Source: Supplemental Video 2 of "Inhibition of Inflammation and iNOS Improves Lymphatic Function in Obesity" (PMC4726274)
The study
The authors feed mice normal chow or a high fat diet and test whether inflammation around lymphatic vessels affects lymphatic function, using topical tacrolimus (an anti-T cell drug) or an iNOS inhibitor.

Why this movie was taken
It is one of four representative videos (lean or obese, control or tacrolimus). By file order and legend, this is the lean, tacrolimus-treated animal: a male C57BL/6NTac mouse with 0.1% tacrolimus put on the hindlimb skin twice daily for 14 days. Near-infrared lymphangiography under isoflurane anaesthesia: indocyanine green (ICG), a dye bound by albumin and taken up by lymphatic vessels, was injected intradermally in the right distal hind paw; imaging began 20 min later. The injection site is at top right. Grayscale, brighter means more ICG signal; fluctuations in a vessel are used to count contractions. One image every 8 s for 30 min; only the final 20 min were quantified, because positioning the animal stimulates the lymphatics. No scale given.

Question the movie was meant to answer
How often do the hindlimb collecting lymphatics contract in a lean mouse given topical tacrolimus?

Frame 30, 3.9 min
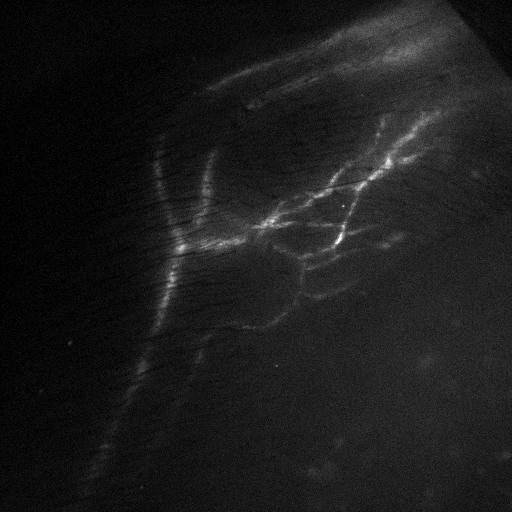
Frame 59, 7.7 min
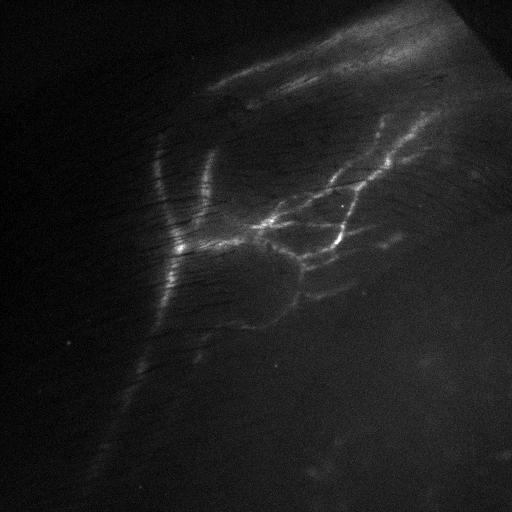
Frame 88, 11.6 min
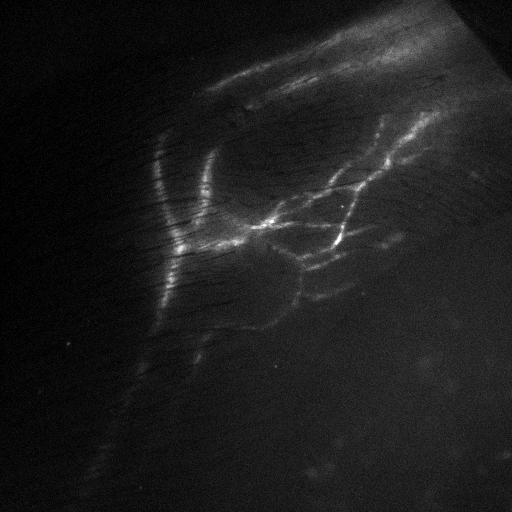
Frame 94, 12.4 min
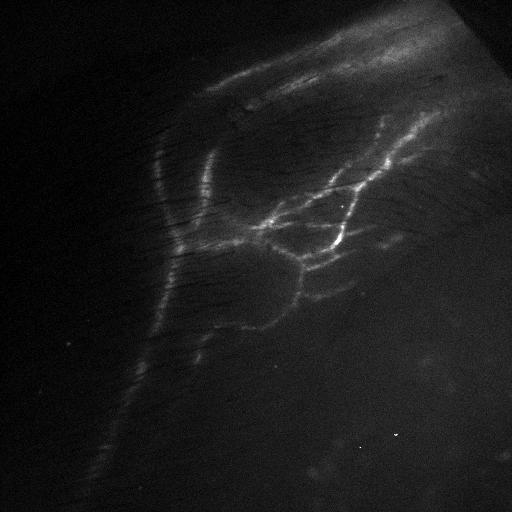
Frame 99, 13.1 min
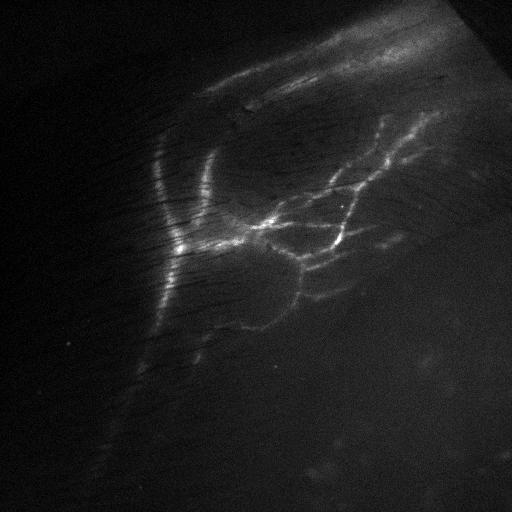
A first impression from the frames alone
Inner vessel fills while the adjoining junction empties, from beginning to end. Seen: when the junction, link and near collector lose ICG (for example 3.1, 13.2, 18.5, 27.9, 29.7 min), the inner vessel brightens or reaches its peak, often within one 8 s image. The opposite sign argues against a change in illumination, focus or dye. The background describes vessels pumping but not a side vessel that gains lymph during a neighbour's stroke. Inference: it may act as a compliant side reservoir, receive diverted lymph, be held up by a contracted outlet, or have its own pacemaker in antiphase. Reflux through a leaky valve is also possible and would lower net output, which counting contractions would not detect.

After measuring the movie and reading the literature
Tributary brightens when the lymph junction empties
In one mouse hindlimb, a small lymph vessel lying beside a junction brightened with dye in 41 of the 49 moments when that junction suddenly emptied; the two alternate, but images every 8 seconds cannot show whether lymph is held up, pushed back or pumped out of turn.

Below the knee of this one lean, tacrolimus-treated mouse, an inner and an outer curved vessel and a plexus come together at a junction. Nothing here can show valve state, pressure or flow direction: one image per 8 s is slower than a stroke. What can be shown is timing. In 49 sharp junction drops the inner vessel rose in 41 (at most 36 in any time-shifted control) and fell again by the next image in 44. The detrended correlation is -0.42 with the junction and -0.49 with the link, outside every circular shift. Skin patches, vessel position and width do not explain it, and the sign stays, weaker, without background subtraction. The first reader's observation is therefore confirmed, though the gain is only about 11%.

The cause is open. A similarly placed vessel in other movies runs from the injected paw, so I take the inner vessel as a tributary, not a blind reservoir. The most ordinary reading is series pumping: the contracting junction shuts the tributary's outlet, and it empties when the junction refills. In its favour, relative gain was larger upstream than near the outlet in 42 of 49 strokes. Against it, gain did not grow with time since the previous stroke (rho 0.04) or with drop size (rho 0.16), and glare near the outlet may exaggerate the gradient. Deeper troughs do go with a brighter inner vessel (rho -0.39), which also fits reflux, as does a hub branch that brightens with the inner vessel (0.72). An inner vessel beating half a cycle from the junction is also possible.

Three supports failed on recount: the outer vessel's upper end rose in only 26 and 31 of 49 strokes, and the distal collector in 31, all within chance; Video 6, negative by correlation (-0.39), showed a rise in 3 of 8 drops. Video 5 is in phase by correlation and flat by events (16 of 31). Videos 1, 3 and 4 show nothing, with dim vessels. So no other movie clearly repeats it.

The paper counts peaks in a region of interest and plots single traces; I found no comparison of vessels. Alternating valve action of neighbouring segments is known in mouse collectors (PMC4785392), and models favour delays at junctions (PMC4742072). What remains is one well-counted example at a hindlimb confluence, plus a caution: with one threshold, troughs come at 1.85/min in the junction and 0.80/min in the inner vessel, so a rate depends on the region chosen.

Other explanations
(1) Reflux from hub/link into inner through a leaky or late-closing valve, about 25%. For: diagonal branch between hub and inner base moves with inner (r 0.72; level at strokes beyond null, though it rose in only 30/49); deeper troughs go with higher inner (rho -0.39). Against: gain weakest at outlet end (42/49); no scaling with drop size (rho 0.16). (2) Inner vessel has its own or a coordinated contraction half a cycle from the junction, about 22%. For: inner is low while junction fills, shared 2.4-2.7/min band, gain independent of interval. Against: past inner signal adds little to predicting junction (R2 0.148 to 0.177) and inner troughs are fewer (0.80 v 1.85/min, same threshold). (3) Diversion of inflow between parallel routes, about 5%: not separable. (4) Glare, subtraction, illumination or motion, about 3%: against, raw intensity, straight-baseline profiles and skin controls. A blind compliant reservoir is disfavoured by layout, not excluded.

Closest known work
Nearest: PMC4785392 (opened): mouse flank collector in vivo, NIR and Prox1-GFP; valve opens during contraction of the upstream lymphangion and closes shortly after contraction of the downstream one. Same alternation of neighbouring segments, but along one vessel with valves visible. Left as new: a count (41/49) at a hindlimb confluence, in one animal, mechanism open. PMC4742072 (opened): network model; a delay between contractions at a junction beats synchronous pumping; cites coordinated propagation in situ, also at branches. Predicted, with delays of order a second rather than 8 s frames. PMC12714131 (opened): mouse popliteal and cervical pressures; neighbouring segments contract alone or entrained. PMC3744037 (opened): two parallel rat-tail collectors differ in function; phase not treated in passages read. PMC5935665 (opened): mouse hindlimb anatomy, footpad network to lateral collector; no phase in passages read. PMC5147819 (opened): model of local synchronisation.

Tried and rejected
Scattered light, background subtraction, motion and slow trend as full causes. Gain against drop size and against interval since last stroke: no relation. My earlier claim that the outer vessel's upper end repeats the filling: event count is at chance (26/49, 31/49), withdrawn. Distal collector as receiver: within null, withdrawn. Video 6 as a repeat: 3/8 events, withdrawn. Mass balance: +3.7k inner box against -114k junction, link, collector, dominated by glare, not used. Lag prediction: little gain either way. First ROI set in other movies was poor; replaced, but some spots in Videos 3, 4, 5 still had negative means.

